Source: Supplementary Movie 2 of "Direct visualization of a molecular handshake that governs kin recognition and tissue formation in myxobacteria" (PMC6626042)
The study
The authors use fluorescent protein fusions and live microscopy of the soil bacterium Myxococcus xanthus, which moves by gliding, to study the cell surface receptor TraA, its partner TraB, and how cells interact with their neighbours.

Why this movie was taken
It follows one pair of live cells on an agarose pad. The cell labelled Donor (right) expresses SSOM-GFP, a green lipoprotein reporter on the periplasmic side of the outer membrane. The cell labelled Recipient (left) does not express this reporter; according to the text it carries TraA-mCherry, but no red channel is seen in the frames checked. The two cells have compatible TraA receptors. Three stacked panels show the same field: phase contrast (top, cells dark), GFP fluorescence (middle), and the two merged (bottom). Frames were taken every 45 s; the printed clock runs from 0 to 810 s. No scale bar is seen in the frames checked.

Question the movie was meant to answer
Where is the GFP signal in each of the two cells over time, and does its distribution change with how the cells are positioned relative to each other?

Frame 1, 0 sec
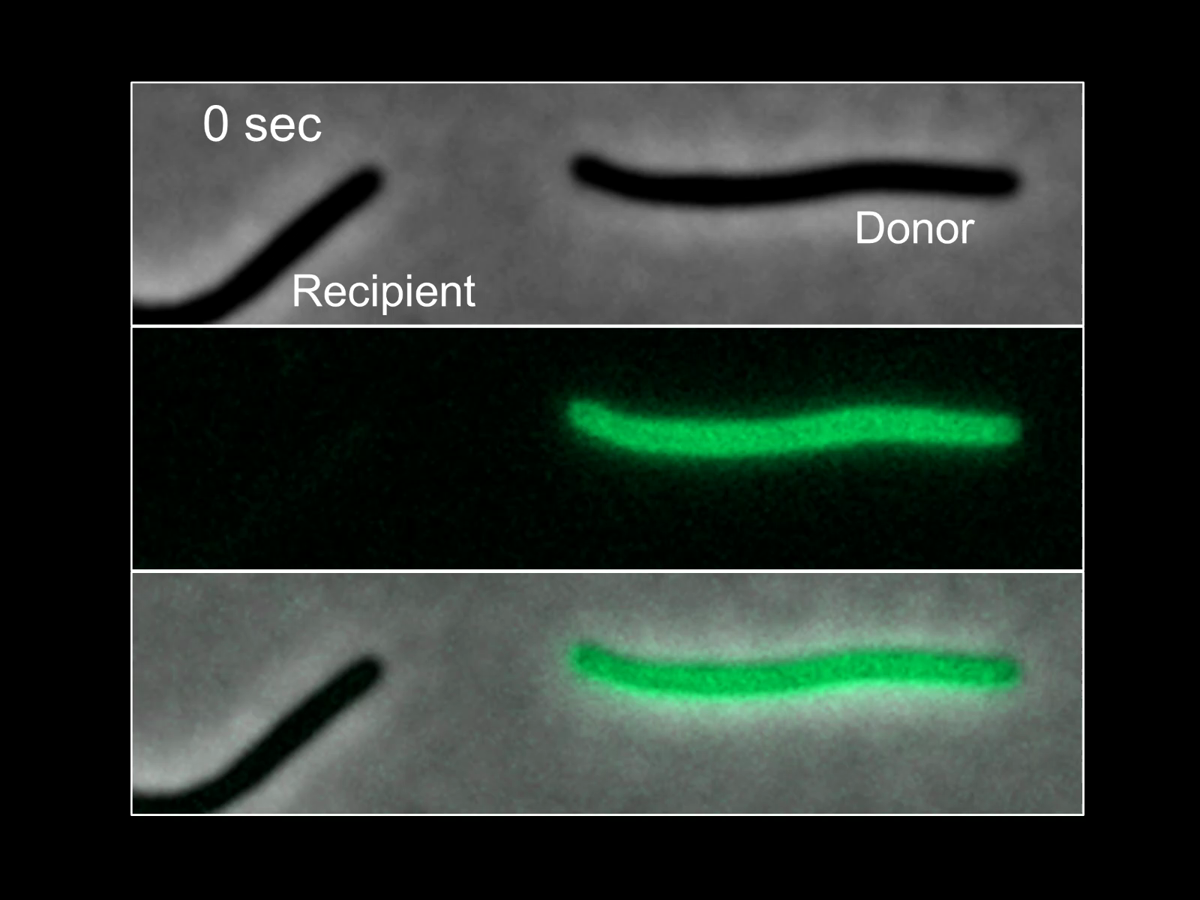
Two *Myxococcus xanthus* cells lie apart on the agar, so this frame gives the baseline before any contact. Each is a flexible, Gram-negative rod that can glide over surfaces and so meet neighbours. From other work, TraA sits on the cell surface and works with TraB. A variable region of TraA recognises matching receptors on a neighbour, and cells with compatible receptors that touch can exchange outer membrane lipids and lipoproteins, probably through transient membrane fusion (PMC12045341, PMC3721248).

SSOM-GFP is a lipid-anchored cargo reporter on the inner face of the outer membrane. It therefore reports where donor membrane protein resides, not where TraA is. Because the recipient does not make it, clear GFP there later would point to transfer from the donor. The movie can also test whether the reporter stays spread out or redistributes where the cells meet.

For now, the donor carries GFP along its whole length, including both poles, with no obvious cluster, as expected of a lipoprotein distributed throughout the envelope. The signal fills the cell's width because the optics do not resolve the thin envelope of so narrow a rod. The recipient shows only a barely detectable trace, about 2% of the donor's brightness. With no contact yet, this is probably its own autofluorescence, and it sets the level that transferred cargo must exceed. A clear gap separates its near pole from the donor's. One frame cannot show whether either cell is gliding.

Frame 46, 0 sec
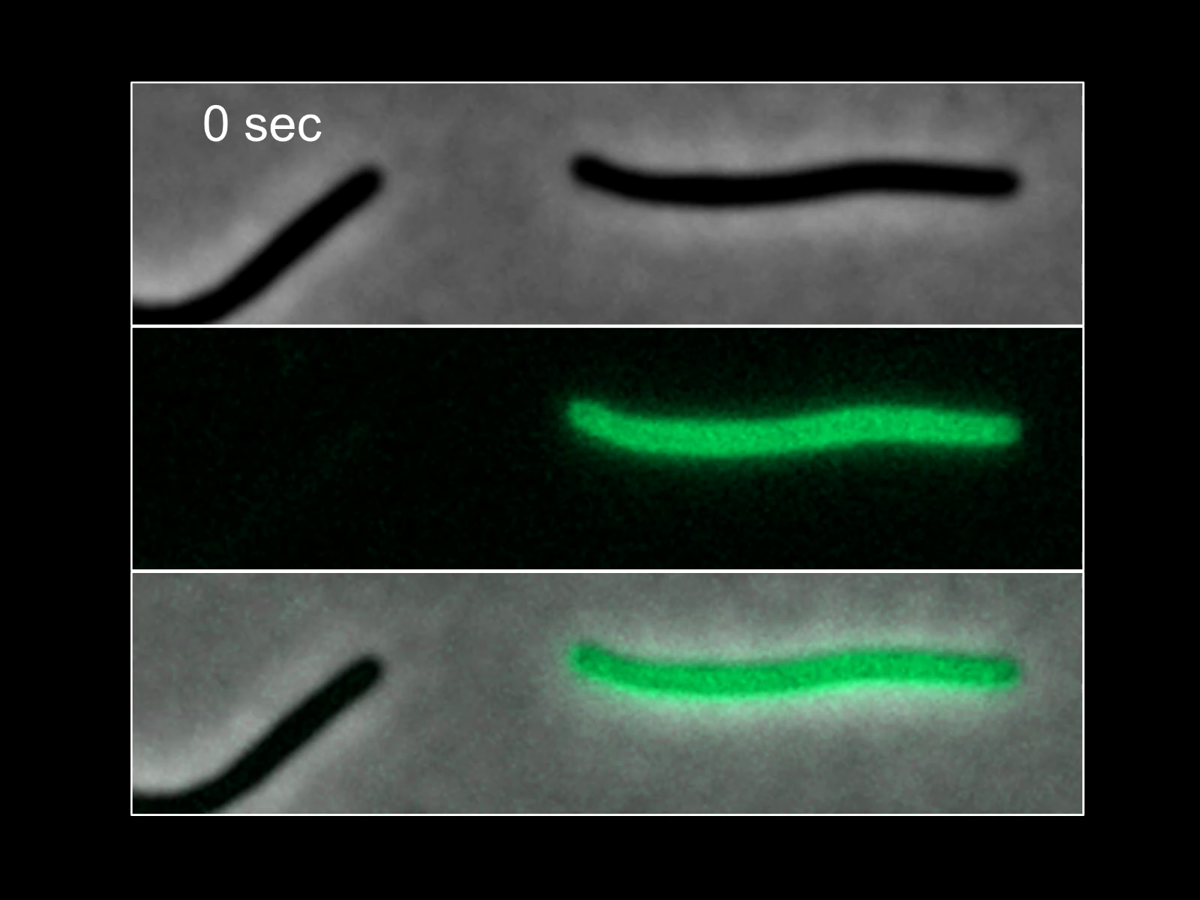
Neither cell has changed, because no biological time has passed: the clock still reads 0 s and this is the same opening exposure, held on screen. The unchanged positions therefore do not show that the cells are stationary, and the steady SSOM-GFP does not show that the reporter is stable or immobile in the donor's outer membrane.

The pre-contact state still stands: the reporter is spread along the donor, the recipient shows only its faint baseline trace, and bare agar separates their nearest poles. With no contact visible, TraA on one cell has no opportunity to engage TraA on the other, so the absence of transfer here says nothing about whether their receptors are compatible. Gliding can first be judged at the next 45 s exposure. In other work, *M. xanthus* cells commonly glide a few micrometres per minute, so a moving cell could cover a visible part of its own length in that time.

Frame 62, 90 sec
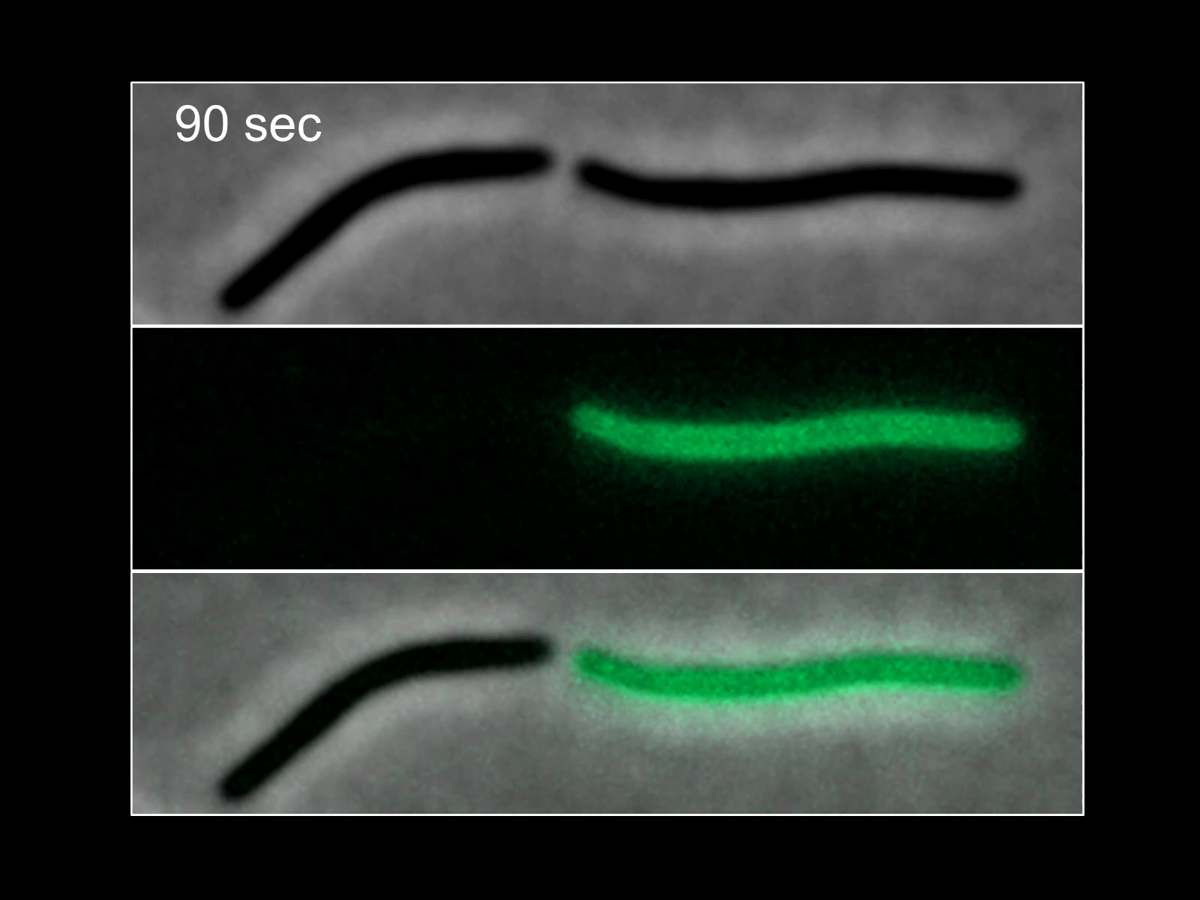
The recipient is gliding pole-first toward the donor, while the donor stays essentially in place. In 90 s the recipient advances by about half its own length and its trailing pole comes into view. The rest of its flexible body follows the curved path set by the leading pole, as expected of active gliding rather than drift. In other work, such movement of single cells on agar is driven by Agl–Glt motor complexes that push against the surface at adhesion sites along the cell. Type IV pili could also contribute, and this movie cannot separate the two. The turn toward the donor does not by itself show attraction.

A gap about one cell width wide still separates the nearest poles, so no contact is visible. The recipient shows nothing beyond its faint baseline trace, and SSOM-GFP shows no cluster at the donor's facing pole, so proximity alone has not redistributed it. The donor dims by about 15% along its length before any contact, so loss of cargo to the recipient cannot be the cause; photobleaching or a change in focus or illumination is likelier.

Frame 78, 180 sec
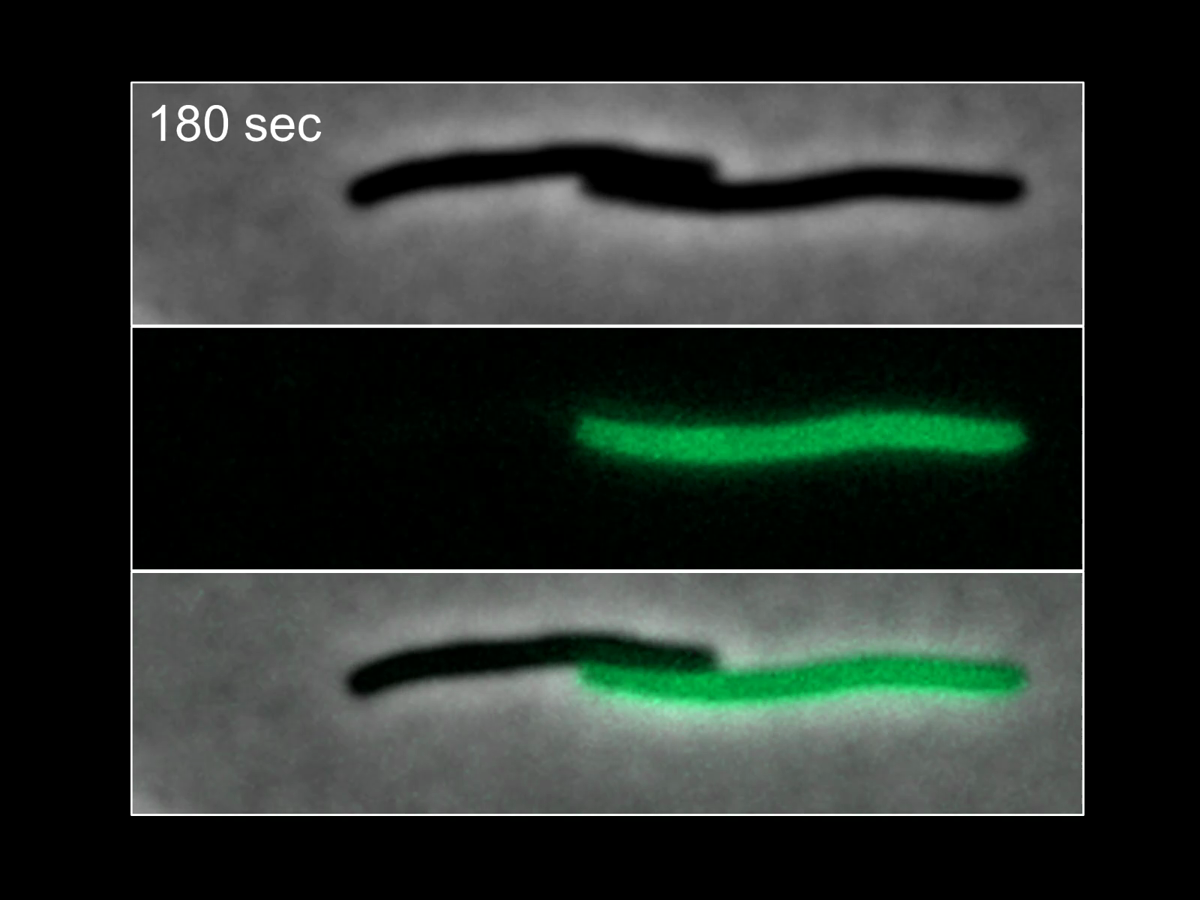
The recipient has reached the donor and now glides along its flank, giving TraA on the two surfaces its first chance to engage. Its leading pole passes the donor's near pole by 135 s, and by 180 s the cells lie side by side over about a third of the donor's length. The recipient keeps a similar pace across both steps, so contact does not visibly stop it. The donor's near pole is deflected slightly aside, probably pushed by the passing cell.

SSOM-GFP remains spread along the donor, with no cluster at the shared side. The recipient's free rear shows only the faint trace it had before contact. The tint in its overlapping part is little stronger than the haze beside stretches of donor that nothing touches, so it is mostly donor glow. Contact has lasted 45–90 s, so receptor binding may have begun, but any membrane fusion or cargo transfer cannot yet be told from glow. The donor is slightly brighter at 135 s than at 90 s, so changes in focus or illumination affect its brightness as well as any photobleaching.

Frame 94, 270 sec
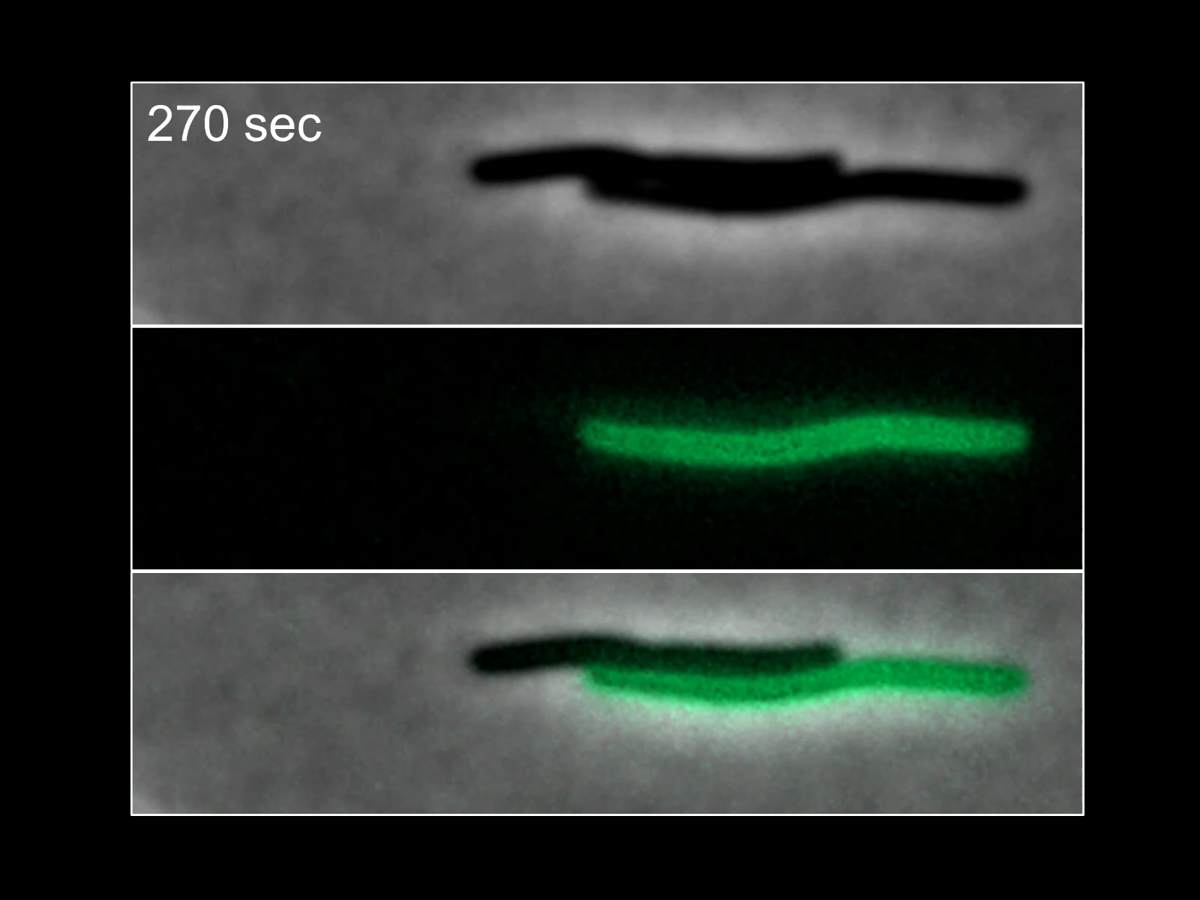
The recipient keeps gliding along the donor's flank, enlarging the contact over which TraA could pair, and the first SSOM-GFP may now be crossing. It advances about a third of its length in two similar steps, so the side-by-side zone covers more than half the donor. The donor barely moves and bends only slightly beside the passing cell. Continued sliding does not argue against TraA binding. In another pair filmed for the same study, TraA-mCherry gathers in a line at the contact while the cells keep sliding, so receptors in a fluid membrane can probably travel with the junction.

SSOM-GFP still shows no cluster in the donor. By 270 s the signal on its recipient side is about twice the haze on its free side, whereas untouched stretches stay near their earlier ratio. Glow alone therefore fits less well, and a small amount of cargo may have entered after 135–180 s of contact, although light scattered by the neighbouring cell could add to it. The far end of the recipient's free rear remains at its pre-contact level, so too little has arrived to be seen throughout the cell. The donor dims slightly in both touching and free regions, as photobleaching would produce.

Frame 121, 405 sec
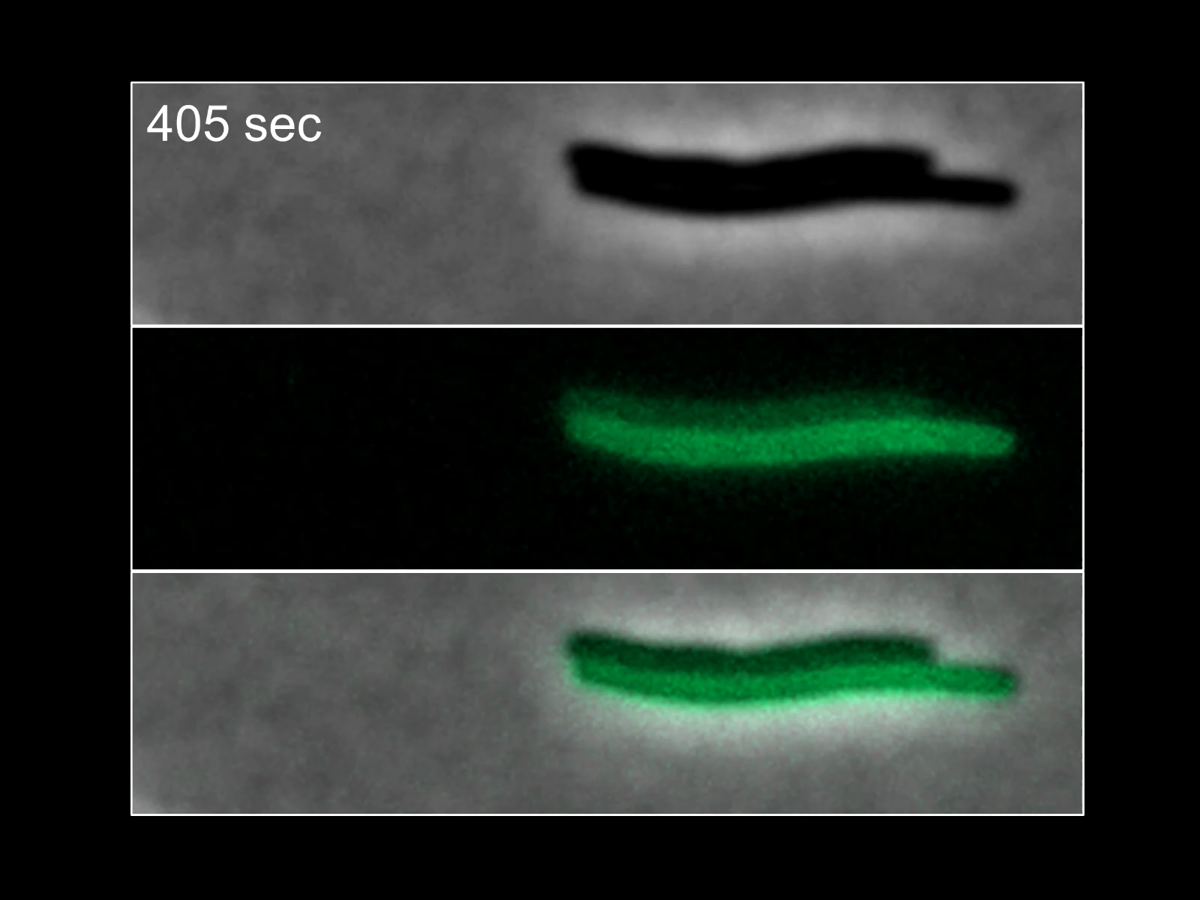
SSOM-GFP is now entering the recipient in amounts that glow can no longer explain, good evidence of outer membrane exchange in this pair. At 315 s the signal on the recipient's side is about two and a half times the haze on the donor's free side. By 405 s it is about three times, nearly even along the contact, and follows the recipient to its outer edge and trailing pole. Delivered lipoprotein probably diffuses through the recipient's outer membrane, since it forms no cluster at the contact. In other work, a similar lipoprotein reporter diffuses freely in this membrane, at about 0.2 µm²/s, fast enough to spread along a cell within about a minute (PMC12045341). The donor dims further, but export and bleaching cannot be separated.

The recipient advances quickly until 315 s, then slows and aligns almost fully with the donor. By 405 s both cells have shifted slightly back the way the recipient came. TraA adhesion could couple them, but so could ordinary side-to-side sticking, and the recipient may have begun to reverse.

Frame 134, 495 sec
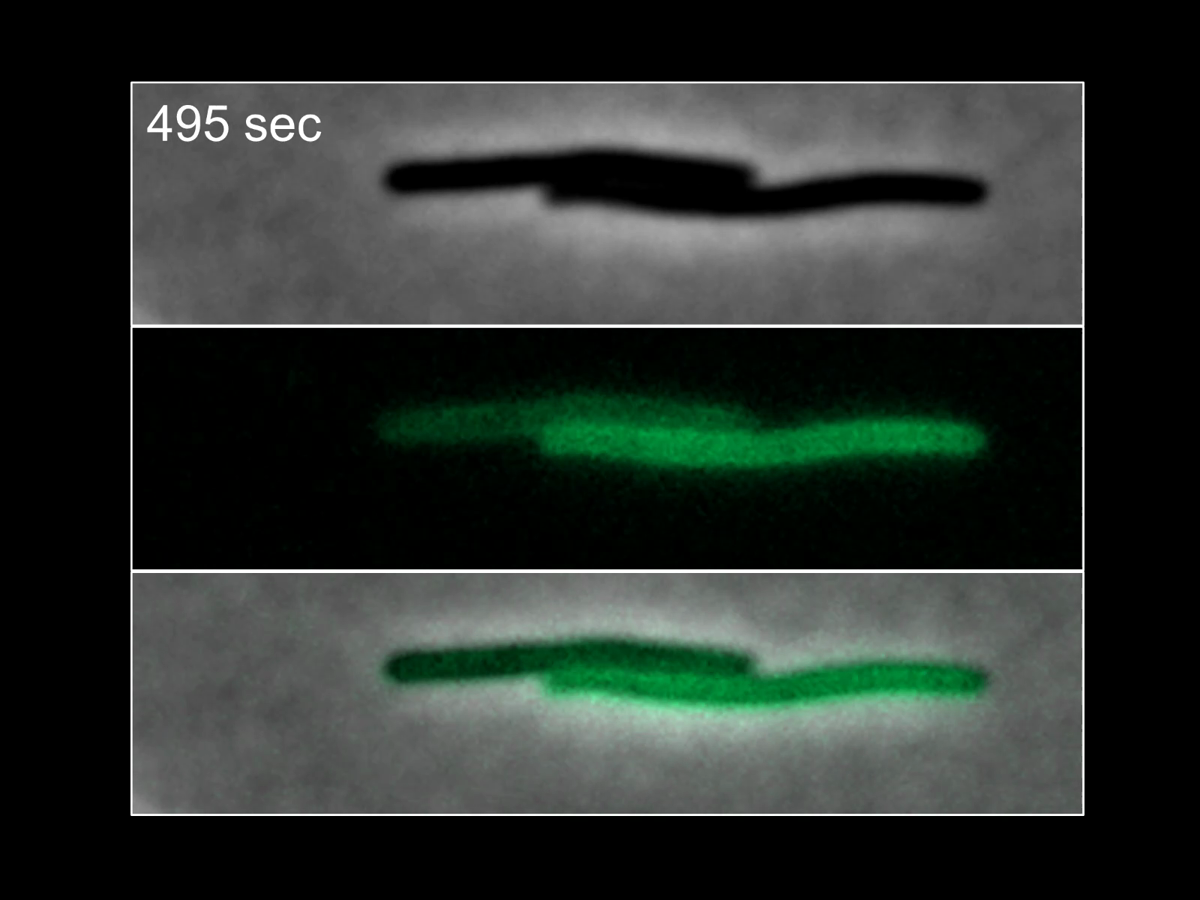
The recipient now carries SSOM-GFP in a part that no longer touches the donor, which makes transfer far more secure. It has reversed, so its former trailing pole leads, and it glides back about half its length in two similar steps. Nearly half of it is now free, and GFP reaches the leading pole at about two-fifths of the donor's brightness. That stretch was near baseline at 270 s and lies beyond the donor's near pole, so donor glow cannot explain it. TraA-dependent membrane fusion with lateral diffusion is the likely route, though TraA is not seen here. At 450 s the newly freed pole is slightly dimmer than the part nearer the donor, but by 495 s the free part is nearly even. Added donor glow is therefore enough to explain the brighter overlap, and the cargo seems already well spread.

In other work, such reversals come from a pole-to-pole switch of polarity proteins such as MglA and MglB (PMC3441718). By 450 s the donor has been carried back by most of a cell width in the same direction, then it stays put while the recipient slides on. The cells were therefore coupled at first, or the donor briefly glided itself, but any adhesion gives way to gliding. The donor still shows no cluster at the contact, so lipoprotein moves without visibly accumulating there.

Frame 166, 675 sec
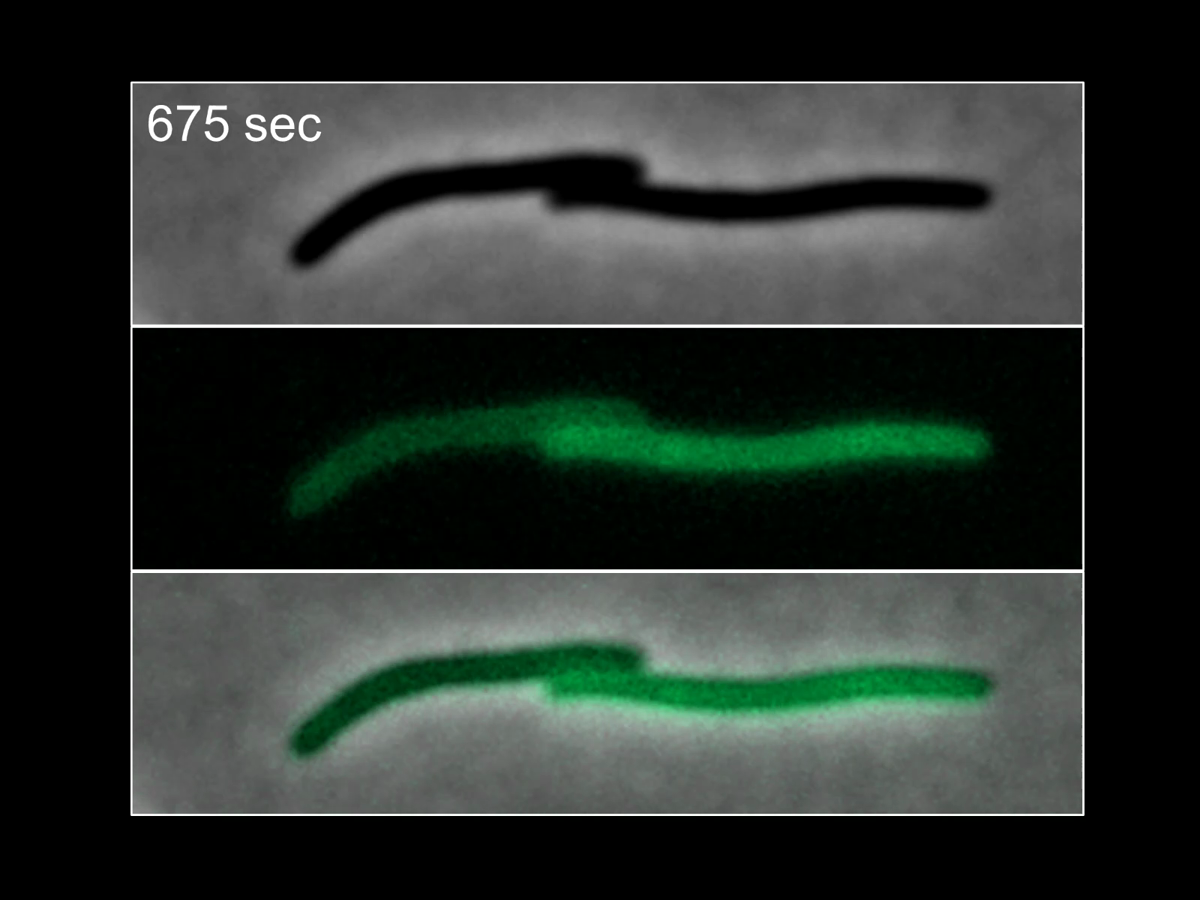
The recipient is pulling away while keeping the SSOM-GFP it acquired, as expected if the lipoprotein now resides in its own outer membrane. It retreats by about a third of its length in 180 s, slower than during the previous interval. It nearly pauses between 540 and 585 s, then picks up again as its flexible front curves away from the line of contact. The pause could reflect adhesion to the donor, but uneven gliding would look the same.

About three-quarters of the recipient is now free, and GFP reaches its leading pole. The stretch that has just left the donor is nearly as dim as the front, so donor glow probably explains much of the brightness in the overlap, and the cargo seems spread fairly evenly by diffusion. Both cells brighten together around 540–585 s and dim again, probably a focus or illumination change, so the useful measure is the recipient relative to the donor. That ratio rises from about 0.43 at 495 s to 0.48 at 585 s, then hardly changes. Transfer therefore probably continued early in this interval and slowed as the contact shortened, although the rise is small.

The donor stays in place, its bend easing as the recipient withdraws, with no cluster at the remaining contact.

